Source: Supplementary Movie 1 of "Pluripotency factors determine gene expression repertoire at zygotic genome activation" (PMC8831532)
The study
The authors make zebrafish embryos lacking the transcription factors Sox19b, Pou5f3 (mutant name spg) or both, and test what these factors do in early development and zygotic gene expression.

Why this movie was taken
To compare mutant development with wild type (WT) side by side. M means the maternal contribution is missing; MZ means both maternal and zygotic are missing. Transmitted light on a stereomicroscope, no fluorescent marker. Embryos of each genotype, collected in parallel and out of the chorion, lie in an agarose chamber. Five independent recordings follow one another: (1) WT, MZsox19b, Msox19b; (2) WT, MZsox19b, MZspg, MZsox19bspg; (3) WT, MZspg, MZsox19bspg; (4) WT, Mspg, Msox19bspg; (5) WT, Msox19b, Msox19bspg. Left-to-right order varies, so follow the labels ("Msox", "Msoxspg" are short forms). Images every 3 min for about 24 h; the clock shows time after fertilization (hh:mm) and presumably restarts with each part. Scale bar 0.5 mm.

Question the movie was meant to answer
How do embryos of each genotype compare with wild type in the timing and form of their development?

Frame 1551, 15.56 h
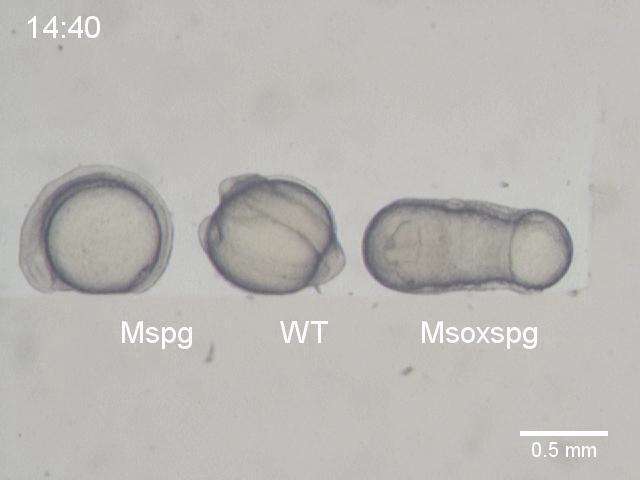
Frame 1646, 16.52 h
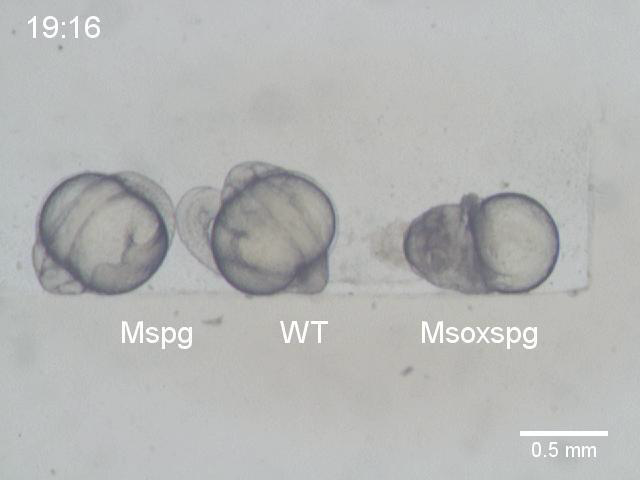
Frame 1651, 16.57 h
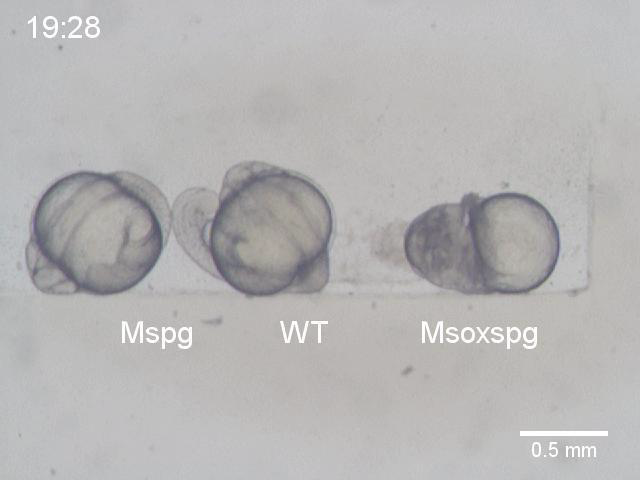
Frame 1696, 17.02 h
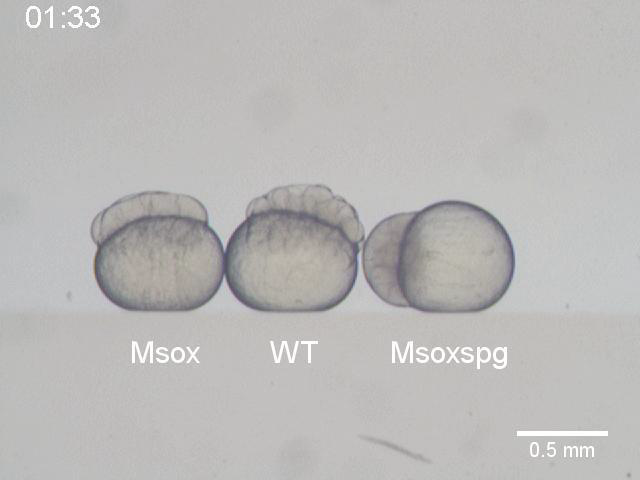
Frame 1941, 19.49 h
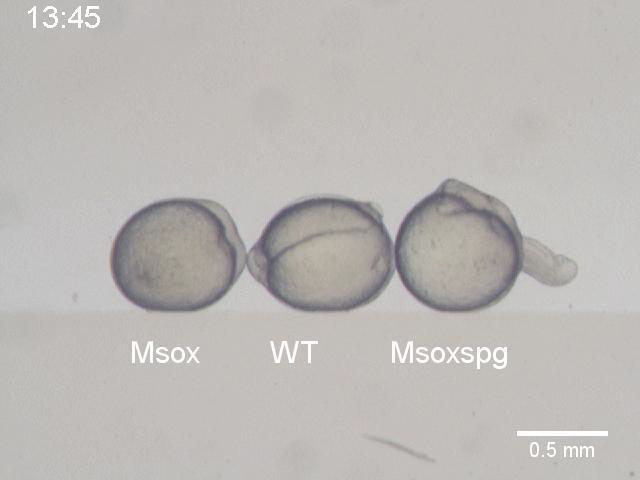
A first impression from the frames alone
One half of the yolk bursts while the other stays round and taut: the waist may have sealed the yolk cell into two compartments. The frames show two yolk lobes joined through a cell-covered waist. The head-end lobe blebs and ruptures near 17:40, yet the opposite lobe keeps a smooth, round outline to 19:28, nearly 2 h later. It is established that the yolk is one continuous cell, so a breach would be expected to drain both lobes. My inference is that converging trunk tissue closed the connection before the rupture, in effect pinching the yolk cell in two, or that the membrane resealed quickly at the waist. None of the other embryos here ruptures, so the movie offers no comparison.

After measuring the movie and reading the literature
Squeezed yolk bursts on one side only
In one of two mutant zebrafish embryos of this type, the body squeezed the yolk into an hourglass; the head-end half then spilled out and fell apart within about half an hour, while the tail-end half stayed round and full until the recording ended.

The event is real, but it is one embryo: 1 of 2 Msox19bspg embryos in the movie. The other forms no waist. Whether a membrane divided the yolk cannot be tested in transmitted light.

In recording 4 the embryo lengthens, and from about 13:30 a ring of trunk tissue narrows the yolk between two lobes. At 17:28 the head lobe blebs. At 17:40 a smooth, clear sphere has come out of the head end. By 17:52 it is gone, and debris disperses by 18:16. The tail-end lobe does not deflate. Its fitted radius is 48.1 px at 17:16, 47.5 at 17:40 and 49.4 at 19:28, the last frame, with an error of 1-2 px. A separate volume from the outline agrees: 74.8, 75.3 and 79.8 nL at 17:28, 17:40 and 19:28. The embryo as a whole loses 48-67 nL, comparable with the extruded sphere of about 46 nL. The head lobe alone can therefore account for the loss.

Was the yolk sealed in two before this? From 16:16 to 17:16 the head lobe shrank, about 77 to 61 nL, as the tail lobe grew, about 74 to 85 nL, while total volume stayed steady. The simplest inference is that yolk still passed through the neck, which argues against early sealing. Some measurements weaken this. Both lobes grew before 16:04, the tail kept rising slightly after the burst, and the head fit depends on the arc chosen.

The neck looked narrow but grey at 17:28. After the burst a dark line crosses the junction at most thresholds, but at the lowest threshold the gap first widens and never closes. I therefore do not claim a time of closure. A narrow or plugged neck is my preferred explanation, at 0.5; quick resealing afterwards stays close at 0.35, and true sealing beforehand gets 0.15. That the trunk caused the burst is inferred; medium and handling may have helped.

The paper calls these embryos severely dorsalized and cites the movie. Its figures with live embryos show the elongated form at 12 hpf and single round yolks at 22 hpf among survivors; Figs 1, S2 and S3 show no such embryo.

The cause is known: in Bmp-pathway mutants somites constrict and burst the yolk (PMC3907431). Pinching off with healing is known in betty boop in hypertonic medium (PMC2652113), and split yolks in dorsalized embryos (PMC5733366). What is left is a modest single case: one lobe outlasting the other's rupture.

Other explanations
1. COMPLETE SEALING BEFORE RUPTURE (first reader's preferred form; 0.15). For: tail lobe undrained. Against: apparent exchange until 17:16, grey neck at 17:28 and still at 17:52-18:04. Sealing in the last 12-24 min is not excluded.
2. OPEN YOLK, BREACH RESEALED OR PLUGGED AFTERWARDS (0.35; the first reader's alternative). For: extruded yolk is a smooth sphere at 17:40; a gap remains after the burst; pinching off and healing is reported for bbp embryos in hypertonic medium (PMC2652113). Against: the loss (48-67 nL) needs little or no tail yolk, and none is measurably lost even while the sphere leaves.
3. YOLK TOO VISCOUS OR GELLED TO DRAIN (can coexist with 1 and 2). For: slow exchange beforehand. Against: about 46 nL left within about 12 min; tail lobe brightness relative to background unchanged (173.6/193.3 to 168.3/187.0).
4. IMAGING OR EDITING ARTEFACT: rejected; clock steps are regular and chamber marks stay put.
5. HANDLING, CHAMBER CONTACT OR LOW-SALT MEDIUM TRIGGERED THE BURST. Dechorionated, 0.3x Danieau, agarose chamber, touching its lower wall. Possible and untested with one burst embryo; it would not by itself explain the surviving lobe.

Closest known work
PMC3907431 (opened by keyword), nearest for cause: in swirl/bmp2b and somitabun/smad5 zebrafish, anterior somites expand, constrict the yolk and burst it. Same course; no surviving half in the passages read.
PMC2652113 (opened by keyword), nearest for division: betty boop embryos constrict and burst at 50% epiboly; in hypertonic medium the blastoderm pinched off from the vegetal yolk and healed. Differs in stage, gene and medium.
PMC5733366 (opened by keyword): rare split-yolk embryos among dorsalized TDCIPP-treated embryos, likened to split top. No rupture of one part in the passages read.
PMC3814294 (opened by keyword): ints6 mutants; strongly dorsalized embryos often lyse before 24 hpf.
PMC7402524 (opened by keyword): dorsalization on nanog knockdown; no yolk rupture in the passages read.
LEFT AS NEW: only that, in 1 embryo, one yolk lobe outlasts the rupture of the other after gastrulation in ordinary low-salt medium. Original swirl and split top papers were not opened and may show it.

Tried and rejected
Splice or clock artefact: rejected. Tail leak: none beyond error by circle fit or outline volume. The 0.5 px dip in tail radius at 17:40: below error, and not reproduced by the outline volume. Head fit at 17:40 failed (residual 13.6 px) and was discarded. Outline volume at 17:40, threshold 150, merged with the sphere and frame-edge neighbour, so not used. 'Neck closes fully after the burst', in my first draft, is withdrawn as a firm claim: it appears at thresholds 120-135 but not 115. Repeat in the second Msox19bspg embryo: absent. Ten literature searches: none found the survival of one half.

